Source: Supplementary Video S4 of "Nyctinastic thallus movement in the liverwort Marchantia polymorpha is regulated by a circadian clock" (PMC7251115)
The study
The authors film young gemmalings (asexually produced plantlets) from the side to follow the position of their thallus lobes over days, and test whether clock genes and the hormone auxin influence it.

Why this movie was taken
It belongs to a set with added auxin (indole-3-acetic acid, IAA): mock (S2), 10 nM (S3) and 100 nM (S4, this one). It shows one wild-type gemmaling on solid Gamborg's B5 medium with 100 nM IAA. Plants were first grown without added IAA in 12 h light/12 h dark, kept on IAA for one more day in that cycle, then moved to continuous light (red and blue LEDs, 20 °C). Single panel, greyscale side view, no fluorescent marker; the plant appears dark on a pale background. Frame interval and scale are not stated for this movie; there is no printed clock.

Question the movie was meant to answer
How do the size, shape and lobe position of a gemmaling change over time on 100 nM IAA?

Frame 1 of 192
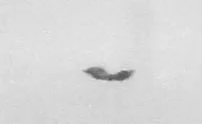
The plant is a Marchantia gemmaling, a plantlet grown from a gemma that carries two meristems in notches on opposite edges. Each notch adds cells to a flat, haploid thallus lobe, which has a dorsal, photosynthetic face and a ventral face that anchors the plant with rhizoids. The thallus has no hinge-like motor organ, so a lobe probably rises when its ventral side expands faster than its dorsal side and sinks when the balance reverses. Clock genes could time that imbalance.

Auxin could shift it too. In Marchantia, auxin is known to regulate cell expansion, rhizoid formation and dorsoventral patterning through a compact TIR1-ARF pathway, and high external doses stunt growth. The experiment asks whether 100 nM IAA alters growth or lobe position. Because continuous light removes the day-night cue, any repeated rise and fall would point to an internal timer.

At the start, the gemmaling is small and already has two lobes rising from a low centre in a shallow U. Their margins flatten outward, so the lobes are only modestly raised. One lobe shows more of its face, probably because it is tilted toward the camera. Rhizoids are not resolved, and a single frame cannot show whether the lobes are rising or falling.

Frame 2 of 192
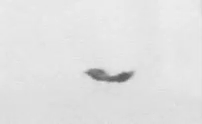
The gemmaling holds its posture over this single interval: both lobes keep the same shallow U and show no measurable gain in length or thickness. The whole plant sits very slightly lower, but centre and lobes shift together, so this is more likely settling of the medium or camera than lobe sinking, which would lower the tips relative to the anchored base.

The stillness fits a movement driven by growth. Cells in a thallus enlarge by slow wall yielding under turgor, so a small difference in expansion between the ventral and dorsal sides would probably need many frames to bend a lobe visibly. It therefore says nothing yet about whether 100 nM IAA slows growth or alters lobe position; this frame mainly confirms the starting posture against which later changes can be judged.

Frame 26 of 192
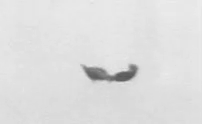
The gemmaling raises both lobes, then lets one of them ease back while it starts to lengthen, so 100 nM IAA has blocked neither movement nor growth. Up to about frame 17 the outer parts of both lobes lift while the tip-to-tip span stays almost constant, deepening the U. This fits bending, probably because ventral cells expand faster than dorsal ones. From then to frame 26 the span widens by about a tenth as the tips extend.

In that second stretch the broad face of the lobe with a thin, raised point sinks by about a tenth of the plant's height, a first small downswing, while the tip itself holds level. The other lobe keeps lifting slightly and turns its end steeply upward into a blunt knob. Young tissue near the apical notches probably still expands readily, whereas the older centre stays low and anchored. Twisting toward or away from the camera could also contribute to these outlines.

One rise and a slight fall in one lobe do not make a rhythm. The mock and 10 nM plants also sink over these frames, so the dip is not specific to 100 nM IAA.

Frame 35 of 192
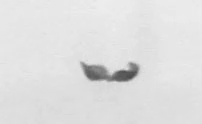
The gemmaling lifts its lobes again, and the blades now fill out as well. Both ends rise gradually, by an eighth to a sixth of the plant's height above the fixed base, while the tip-to-tip span widens by only about 7%, so the gain is mostly upward. This fits renewed faster expansion on the ventral side. The blunt end of one lobe hooks further inward over its own blade, as expected if curvature is accumulating near that apex.

Growth is no longer confined to the tips. Both broad faces stand taller, and their inner edges advance toward each other, shortening the exposed central waist. Cells in the flanks of each lobe are probably enlarging, although a lobe rolling toward the camera would also show more face. The broad face that had dipped slightly now rises past its earlier height, so that lobe has gone through a small rise, dip and second rise.

Such a repeat under continuous light is a first hint of an internal timer. The mock and 10 nM plants rise over the same frames, so the movement is not peculiar to 100 nM IAA.

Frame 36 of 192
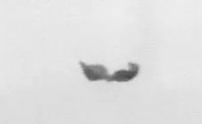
The gemmaling holds its raised posture over this single interval. The pointed tip, the inward-hooked end of the other lobe and the anchored centre keep their relative positions, and neither the tip-to-tip span nor the gap between the broad faces changes measurably. The pointed tip may be a trace higher, but the difference is within frame-to-frame flicker. The fine, comb-like fringe on that lobe's outer edge is probably a video artefact rather than emerging rhizoids.

The lifting seen over the preceding frames accumulated gradually, so one step without visible change does not show that it has stopped. Ventral cells may still be expanding slightly faster than dorsal ones, at a rate too small to resolve here, or the two sides may be nearing balance at the top of the rise. Only a sustained drop of the tips relative to the base would mark a reversal, and none has begun. This frame adds nothing on the effect of 100 nM IAA.

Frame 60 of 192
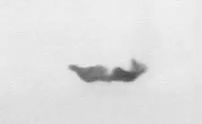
The gemmaling spreads its lobes outward as it grows and makes a clear downswing, lowest at about frames 50 to 55. Tip-to-tip span increases steadily by about a third. The lobe with the pointed tip stays high until about frame 40, then its outer part sinks by nearly a fifth relative to the anchored base and flattens outward; by frame 60 the fall has stopped. Elongation along its earlier upward slope would have raised the tip, so that lobe must also have bent down, probably because dorsal cells then expanded faster than ventral ones.

The other lobe shows the same swing more weakly. Its mass settles slightly over the same frames, although its inward hook straightens into an upright point that rises. Its outer margin flares sideways and its inner shoulder grows taller at the end of the interval. Unequal expansion across the blade, or twisting toward the camera, could explain this form.

This trough falls about 26 frames after the earlier small dip, and the mock and 10 nM plants are also lowest at frames 50 to 53. A shared, timed movement is therefore more likely than an effect of 100 nM IAA on this descent.

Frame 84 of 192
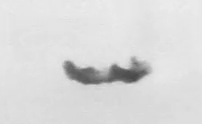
The gemmaling lifts both lobes slightly to a third maximum near frame 66 and then lets them settle until about frame 80, while the end of the pointed lobe thickens. That end stands about a third higher above the underside at frame 84 than at frame 60, but roughly half of this comes from the underside moving down. Over the same frames the lobe's broad inner face sinks and withdraws, widening the gap at the centre. This looks more like a blunt young apex filling out than a whole lobe being raised, though twisting could produce much of the outline.

The maxima near frames 16, 40 and 66 in this lobe are 24 and 26 frames apart, so it has repeated its rise and fall under continuous light, as an internal timer would require. The other lobe also peaks near frame 67, so the two move roughly together, but it swings less. Its upright point stays in place while its outer flank extends and its inner shoulder rises a little.

The swing after frame 66 is less than half the one before it. In the mock and 10 nM plants at least one lobe still swings at full size. Total span grows by about an eighth, so growth continues on 100 nM IAA.

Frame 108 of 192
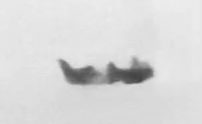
The gemmaling keeps growing, but its repeated lifting has almost died away. Tip-to-tip span increases by a further 9% or so, while the end of the lobe that had thickened gains only about a tenth in height above its base. Both lobes show only a trace of another maximum near frame 90, about the time expected from the earlier spacing. The mock and 10 nM plants still rise and sink clearly around it. Ventral and dorsal expansion have therefore probably come closer to a steady balance in this plant. Late in the interval the blunt end draws out into a thin, outward-leaning point, through elongation or a twist that turns its margin edge-on.

The other lobe mainly fills out: its near blade changes from a tapered wedge to a deep, blunt end, so its outermost edge lies a little lower, and its inner shoulder rises and advances toward the centre. The paler upright point keeps its place and height behind a now sharp blade edge, so it is probably a far margin of this lobe rather than its growing tip.

100 nM IAA still permits growth. Whether it also weakened the swing cannot be decided from one plant per dose.

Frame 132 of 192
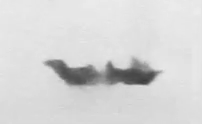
The gemmaling is reclining and lengthening its outer parts while its centre stays anchored. Tip-to-tip span grows by about a fifth, after only 9% in the previous interval. Part of that gain is postural, so it does not measure growth rate alone.

The lobe that had drawn out a thin point extends first and most. Its outer side leans from steep to about halfway over, and its end broadens and flattens nearly to horizontal. The tip moves far outward and ends slightly below its height near frame 112, whereas elongation along its earlier slope would have lifted it. Dorsal cells have therefore probably expanded faster than ventral ones near the apex. In other Marchantia thalli, added synthetic auxin bends the thallus down through expansion of dorsal epidermal cells (PMC4447296), so IAA could contribute here. The lobe as a whole shows no clear swing, while the mock's lobes rise to a maximum near frame 114 and sink to about frame 127.

The other lobe follows later, its blunt end becoming a thin outward point at about the same height. Apical growth or a margin turning edge-on could explain this. Both lobes still extend on 100 nM IAA.

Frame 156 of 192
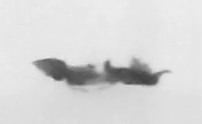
The gemmaling keeps spreading outward, with both tips almost constant in height above the anchored base while tip-to-tip span grows by about a sixth. The slight tip drop noted earlier has not developed into a downswing, so ventral and dorsal expansion are probably near balance over each lobe as a whole. The early swing of about 25 frames has no clear counterpart here, although the mock and 10 nM plants peak again near frame 140.

The lobe that had reclined broadens steadily from a narrow, flattened end into a leaf-like blade. Its lower margin drops and becomes separated from the older base by a step. Apical growth probably widens this young tissue, but a roll exposing more of its face could produce the same outline. The other lobe's lower edge advances, and its point becomes a slender, arched strip, perhaps a blade margin seen edge-on, curving down locally at its end.

Faint lines beneath the centre, barely traceable at the start of this interval, become distinct and keep their position. They could be rhizoids, but marks or shadows on the medium are equally possible. Extension thus continues on 100 nM IAA without a clear rise or fall.

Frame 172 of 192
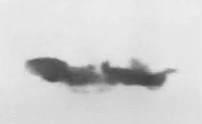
The gemmaling keeps extending without a clear rise or fall. Tip-to-tip span grows by about 9% at close to the previous rate per frame, while both tips stay nearly level above the base. Ventral and dorsal expansion therefore probably remain near balance. The constant posture contrasts with the mock and 10 nM plants, whose lobes peak again near frame 165.

The lobe with the leaf-like blade fills out gradually: its sharp tip becomes a rounded end, its lower margin sinks slightly, and the step to the older base shallows. Lateral expansion of young tissue behind the apical notch could do this, though a roll toward the camera would also expose more face. In the other lobe the broad blade advances faster than its slender strip, shortening the exposed strip, and its inner shoulder edges toward the centre. A pale patch appears late beneath its outer end, perhaps a lower blade margin, rhizoids or a shadow.

Growth thus shows no clear slowing over this stretch on 100 nM IAA. The plant's outline gains about a fifth in area while the mock's gains nearly a third, but lobe tilt affects this side view and there is one plant of each.

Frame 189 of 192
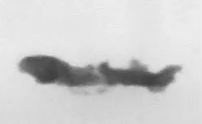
The gemmaling keeps extending, and its lobe ends now thicken in outline more than they move up or down. Tip-to-tip span gains about 8%, close to the previous rate per frame, so growth on 100 nM IAA shows no clear slowing near the movie's end. The leaf-like blade becomes rounder and deeper as its upper edge rises slightly while its foremost edge stays about level. Lateral expansion of young tissue, or a roll toward the camera, fits this better than lifting of the whole lobe.

In the other lobe, the broad blade keeps advancing beneath the slender strip, which late on thickens into a slightly higher, upturned end. Slightly faster ventral expansion could lift it, but a margin turning face-on would look similar. The pale patch beneath travels outward with this lobe and enlarges, making a lower blade margin or rhizoids more likely than a mark on the medium.

The early, roughly 25-frame rise and fall has not returned. Its timer may still be running, since loss of the visible movement does not show that the clock has stopped.

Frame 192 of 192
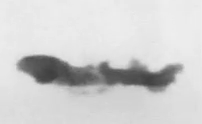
The gemmaling is still extending as the movie ends: tip-to-tip span gains about 2% over these three frames, shared between both lobes and in line with the earlier rate. The leaf-like blade pushes its foremost edge outward while its upper edge stays level, so apical growth is adding length without lifting the lobe. The upturned end of the other lobe may be a trace higher, but the shift is close to flicker. Ventral and dorsal expansion therefore probably remain near balance.

Over the movie the span has roughly tripled, with reclining contributing some of this, so 100 nM IAA did not arrest growth in this plant. The lobes swung up and down about every 25 frames at first, then lost that swing and settled from a raised U into a long, nearly horizontal posture. The mock plant ends instead as a steep V that kept swinging, and the 10 nM plant ends raised less steeply than the mock. That order fits auxin flattening the lobes, and perhaps hiding or weakening the rhythm, but one plant per dose cannot establish it.

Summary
A Marchantia gemmaling grows from two apical notches. Because its lobes have no motor organ, they probably tilt when ventral and dorsal cells expand unequally. Times are frame numbers, since the interval is not stated. It is probably about one hour: the companion movie S1, at one frame per hour, swings about every 26 frames, and the mock in this set about every 25. Delayed-fluorescence rhythms of Marchantia in constant light have a period near 25.5 h (PMC9546472).

Both lobes rose at first, deepening a shallow U. The more mobile lobe reached height maxima near frames 16, 40 and 66 and minima near 26, 53 and 80; the other followed the later swings more weakly. After a trace of a maximum near frame 90 the swing was lost. By frame 132 the lobes were reclining outward, and from frames 156 to 192 they extended nearly horizontally. One formed a broad blade, and the other thickened into a slightly upturned end.

Tip-to-tip span roughly tripled overall, partly through reclining. Twisting toward the camera limits every reading of shape.

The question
This movie answers the question for one plant. On 100 nM IAA the gemmaling grew throughout: its span roughly tripled from frame 1 to frame 192, with no clear slowing at the end. Its shape went from a compact U (frames 1 and 35) to a long, low thallus with broad ends (frames 156 and 192). Lobe position rose and fell about every 25 frames during the first half, at nearly the same frames as in the mock and 10 nM plants, and then stayed almost level. The early swings therefore probably express the circadian clock, although only about three were seen.

Compared with the other two plants, this one lost its swing earlier and ended flatter. The height-to-span ratio near the end was about 0.23, against 0.27 on 10 nM and 0.56 in the mock. This agrees with auxin damping the movement or flattening the lobes, but each dose is a single plant. Rhythms in untreated Marchantia also damp in constant light (PMC9546472), so replicates are needed.

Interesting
1. The visible rhythm faded while growth continued. The left-right pair peaked together near frames 40 and 66, so a plant-wide signal or two clocks set by the same light cycles could drive both lobes. External auxin might mask the movement: auxin levels in wild-type gemmalings are rhythmic in constant light (PMC9202859), and a steady supply could blunt that rhythm. Confidence is moderate for the early rhythm and low for the auxin cause. Clock reporters imaged with lobe position across doses would show whether the clock or only its output fades.

2. The long, low final posture resembles the downward bending that synthetic auxin causes through dorsal epidermal cell expansion (PMC4447296). That study used a different auxin at much higher dose, so confidence is low to moderate. Mapping cell expansion on both faces, at several doses and in auxin-insensitive plants, would test it.

3. Extension looks mostly apical. The pale upright point stayed almost in place from frame 84 to 192 while the outer end beyond it moved away. Older tissue may have nearly stopped elongating, leaving bending to young tissue near the notch. Confidence is moderate, because the inner shoulder also shifted toward the centre. Surface marks or a membrane marker could test this.

4. A pale patch appeared late beneath one outer end (seen at frame 192) and travelled outward with it. It could be rhizoids, which auxin is known to promote, or a lower blade margin. Confidence that it belongs to the plant is moderate; that it is rhizoids, low. Higher-resolution imaging across IAA doses and in rhizoid-defective mutants would tell.

